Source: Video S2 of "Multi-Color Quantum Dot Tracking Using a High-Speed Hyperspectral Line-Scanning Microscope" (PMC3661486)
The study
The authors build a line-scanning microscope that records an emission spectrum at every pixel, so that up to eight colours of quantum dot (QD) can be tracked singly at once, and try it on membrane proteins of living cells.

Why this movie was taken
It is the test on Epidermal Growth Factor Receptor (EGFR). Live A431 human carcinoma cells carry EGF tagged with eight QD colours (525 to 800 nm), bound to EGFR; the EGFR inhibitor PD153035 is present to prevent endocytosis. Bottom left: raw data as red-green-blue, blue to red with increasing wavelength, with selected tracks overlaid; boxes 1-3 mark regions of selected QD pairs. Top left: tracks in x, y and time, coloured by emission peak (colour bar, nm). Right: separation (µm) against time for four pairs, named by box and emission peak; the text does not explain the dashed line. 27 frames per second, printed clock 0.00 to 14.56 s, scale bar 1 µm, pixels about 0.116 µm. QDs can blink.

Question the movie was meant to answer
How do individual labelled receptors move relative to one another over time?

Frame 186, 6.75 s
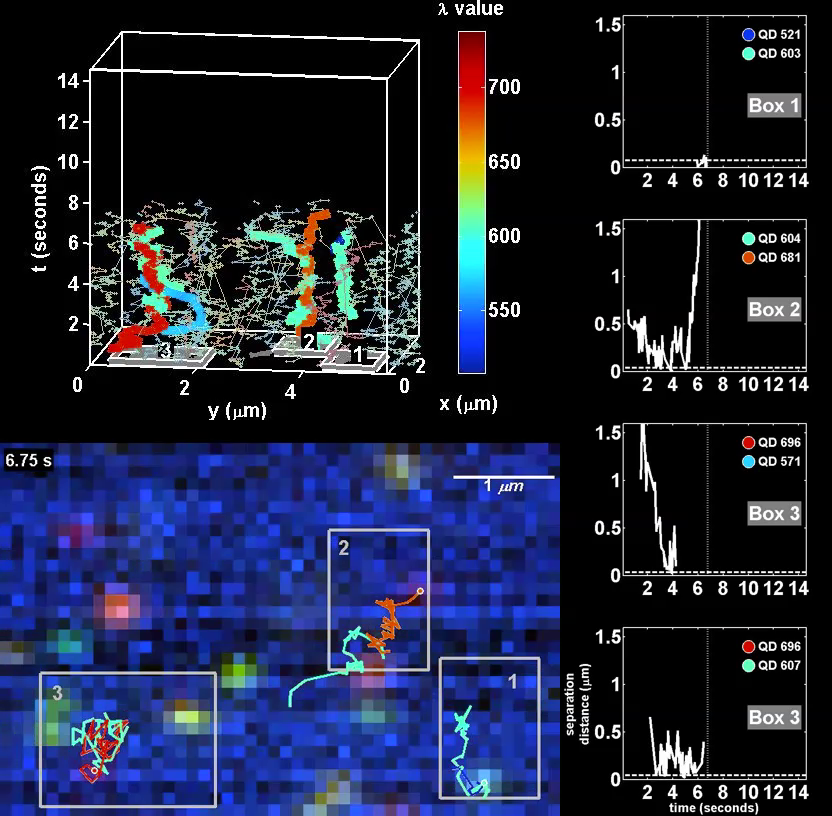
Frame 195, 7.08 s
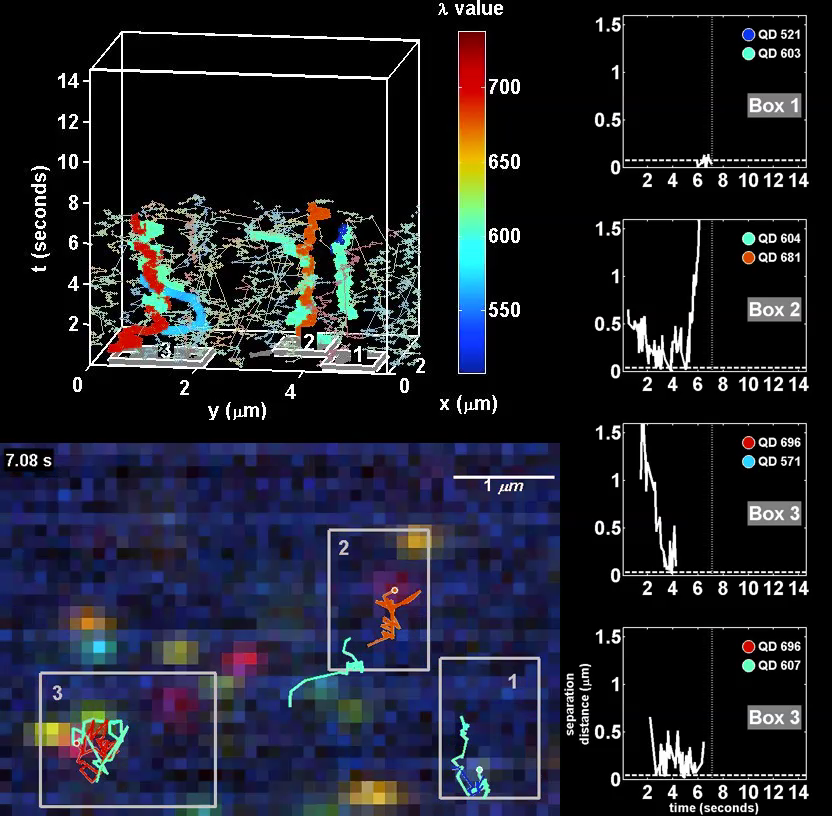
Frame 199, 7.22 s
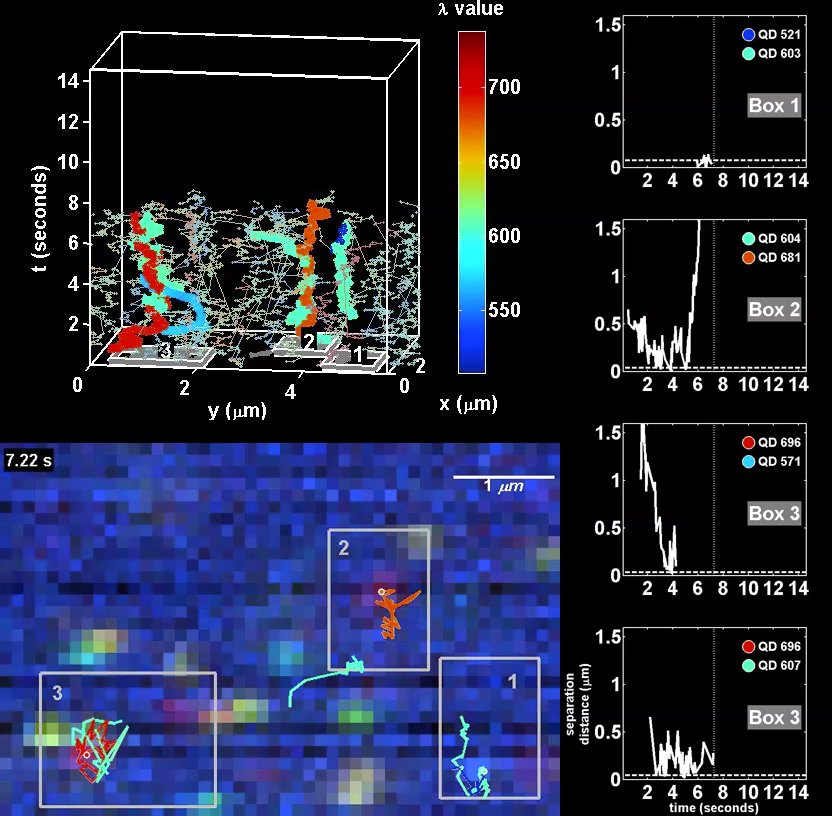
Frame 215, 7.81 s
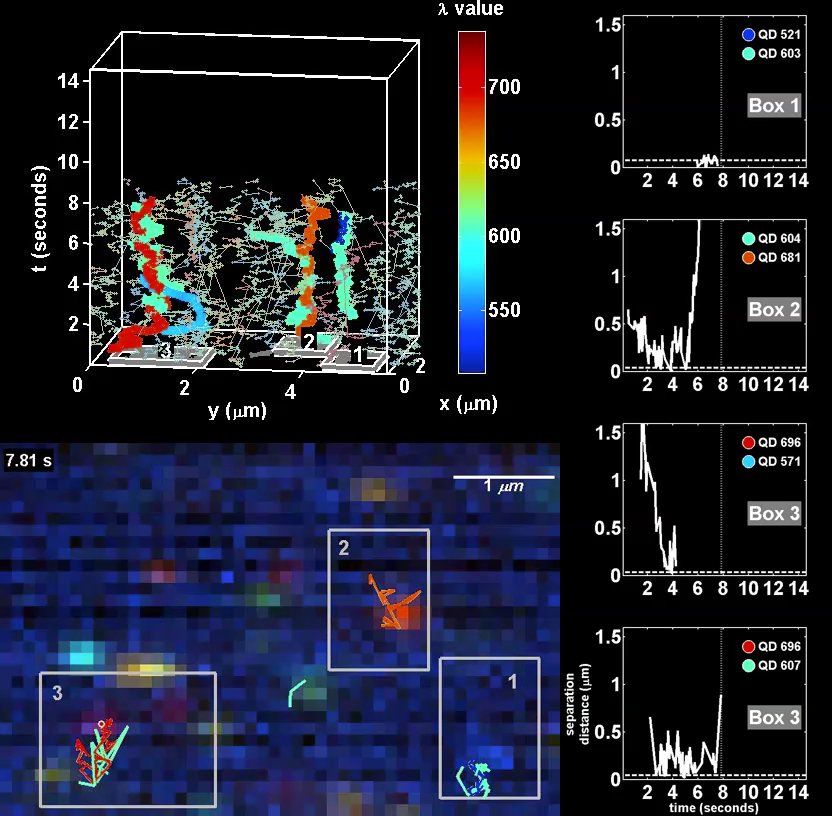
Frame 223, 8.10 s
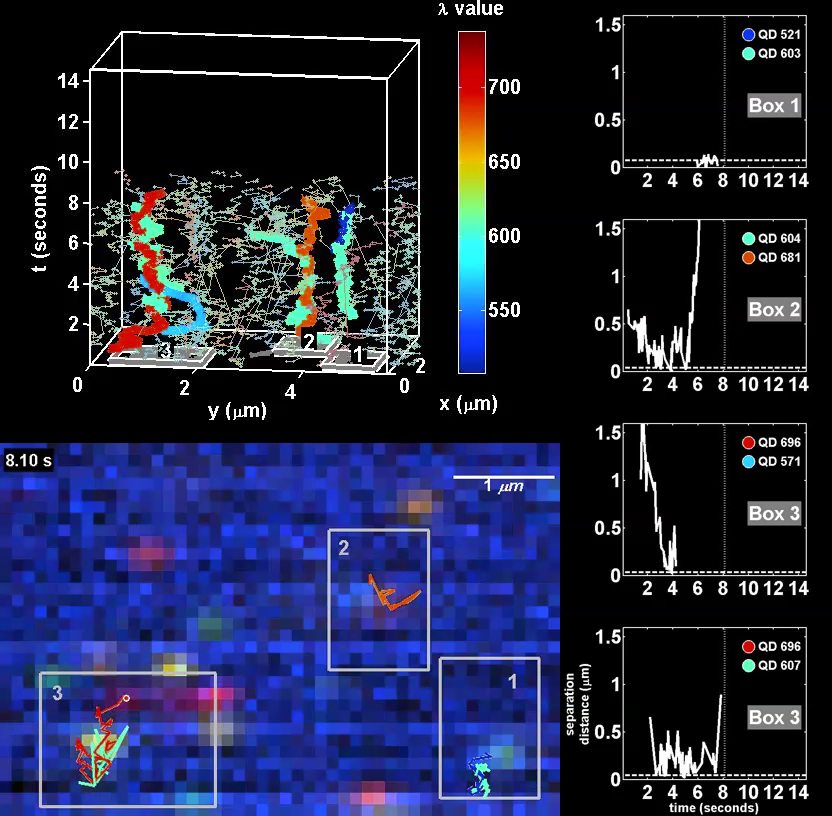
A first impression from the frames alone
One receptor pair stays together across several changes of place for about 8.5 s with the kinase inhibited. Seen: QD 521 lies about 0.1 µm or less from QD 603 at nearly every joint measurement from about 5.9 to 14.56 s, with one widening to about 0.2 µm. The pair moves between sites and is found together again after dark gaps of 1.2-1.7 s. Known: EGF-driven extracellular dimerization does not need kinase activity, but a study cited in the notes gives a mean lifetime near 1 s in inhibitor-treated cells. Inference: this is an unusually long-lived dimer, serial rebinding, a larger oligomer or a shared mobile carrier. The other selected pairs part independently, so drift of the whole field does not explain it.

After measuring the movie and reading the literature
Two labelled growth-factor receptors travel together for 8.6 seconds
In one movie, one selected pair of EGF receptors carrying different-coloured dots stays within about 0.2 µm from 5.9 s to the end while moving across the cell with kinase inhibitor present; the paper itself plots this pair and calls it long-lived and stable.

EGF pulls EGF receptors together through their outer parts, so a dimer can form with the kinase blocked. Does the Box 1 pair really stay together for 8.6 s, and is that surprising?

What cannot be shown comes first. A rendered movie of one pair cannot test a molecular bond, and the one available test of rigid linkage did not discriminate: frame-to-frame displacement correlation is 0.26 for this pair and 0.39 for the Box 3 pair. There is no uninhibited or mutant comparison.

Staying together is real for 1 of the 4 displayed pairs, in the only EGFR movie. The curve runs from 5.91 to 14.56 s, never above about 0.21 µm. In 47 of 47 recovered joint frames the markers are within 0.2 µm, though my filter disfavours wide separations. Correlation rises to 0.81 at 5-10 frames and 0.92 at 11-30; Box 2 and 3 fall to about zero at the longer lag, but Box 3's 0.38 at 5-10 frames lies inside the Box 1 interval of 0.15-0.95. Free receptors starting together never stayed this close in 20,000 simulated runs without confinement. QD 521 is probably a separate dot: its spots are bluer, it is found without a detected QD 603 marker, and an 80 nm spectral gap is easily fitted.

The first reader's wording needs trimming. About half of marker separations exceed 0.1 µm. Near 10.5 s the overlay shows 0.14-0.19 µm where the curve shows no more than about 0.08, which I cannot explain. The 'dark gaps' are mainly loss of QD 521; QD 603 is detected in 24 of 39 and 24 of 45 gap frames. No meeting is seen.

A long-lived receptor complex is the likeliest cause (about 0.5, inferred). A shared moving zone or rebinding (0.25) and probe linkage or a shared carrier (0.2) remain open.

Whether 8.6 s is unusual depends on the reference. At 0.87 per second, from dye tracking with another inhibitor, it would be very rare; at 0.27 per second, recalled from a paper I could not open, about one in ten would last as long. PD153035 is cited as leaving ligand-bound off-rates unchanged. The authors selected this pair, so it gives no frequency.

The source already reports it: Figure 4C is this curve, called long-lived in the text and stable in the video legend. The overlay discrepancy, excursions and gaps are what remain, and they concern measurement more than biology. Interest is low.

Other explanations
(a) Co-confinement, shared moving zone or serial rebinding: 0.25. For: excursions to 0.15-0.2 µm, mean offset changing direction between episodes, low short-lag correlation, unobserved intervals. Against: the two leave sites together (0.92 at lag 11-30), which a moving zone would also give.
(b) QDs linked or aggregated through probe chemistry, or a shared carrier such as a vesicle: 0.2. For: the paper notes monovalent QD probes are difficult to produce; QD 525 is dim (mean 208 counts) so could have been dark before 5.9 s. Against: separations near 0.2 µm are large for an aggregate unless they are error. Not excluded.
(c) QD 521 a false fit on QD 603 light: 0.03. Against: about 80 nm peak gap, where two-emitter simulations show almost no divergence; 31 QD 521 frames lack a detected QD 603 marker (some are detector misses); spots with a QD 521 marker have more blue excess (66 and 73) than QD 603-only spots (33), random -7; blue and greenish patches lie side by side in frames 227-234. Limits: display is rescaled per frame and no spectrum is shown.
(d) Whole-field drift: 0.01. Box 2 and 3 pairs do not share long-lag motion. Direct cross-box comparison was too sparse (3-7 joint frames) and gave 0.66, 0.14 and 0.47 at lag 11-30 from 8-10 displacements, so drift is argued against rather than measured.
(e) Chance encounter of free receptors: 0.01.

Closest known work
Nearest, opened: PMC3661486 (source) - same pair, same reading; nothing biological is left as new.
PMC4375452 (opened in passages): two-colour dye tracking of EGFR; off-rate 1.10-1.19/s with EGF, 0.87/s with gefitinib; 160 nm threshold; tracks with over four consecutive missing frames excluded. Same phenomenon and inhibitor class; differs in cells, dyes and gap rule. It cites Low-Nam 2011 as finding no PD153035 effect on ligand-bound homodimer off-rates.
Low-Nam 2011 (PMC3210321; tried, not in the open collection): QD-EGF two-colour tracking from the same laboratory; known here only through citing papers.
PMC4648588 (opened in passages): EGFR aggregates in clathrin-coated pits in the immobile state; this pair moves.
PMC5234080 (opened in passages): EGF-induced slower dimers/oligomers; no comparable pair lifetime found.
PMC4902571 (opened, little relevant retrieved): EGFR multimers.

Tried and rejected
Short-lag jump correlation as a test for rigid binding: did not discriminate. Automatic reading of plot ink: cursor and compression gave spurious values (0.43, 0.25), so only values also seen in the final frame were used. First marker pass took an edge artefact at (536,795) for QD 521. Cross-box drift test: too few joint frames. Chromatic offset as main cause of separation: paper states under 15 nm and the offset reverses. Searches for a closer PD153035 dimer-lifetime report found none.

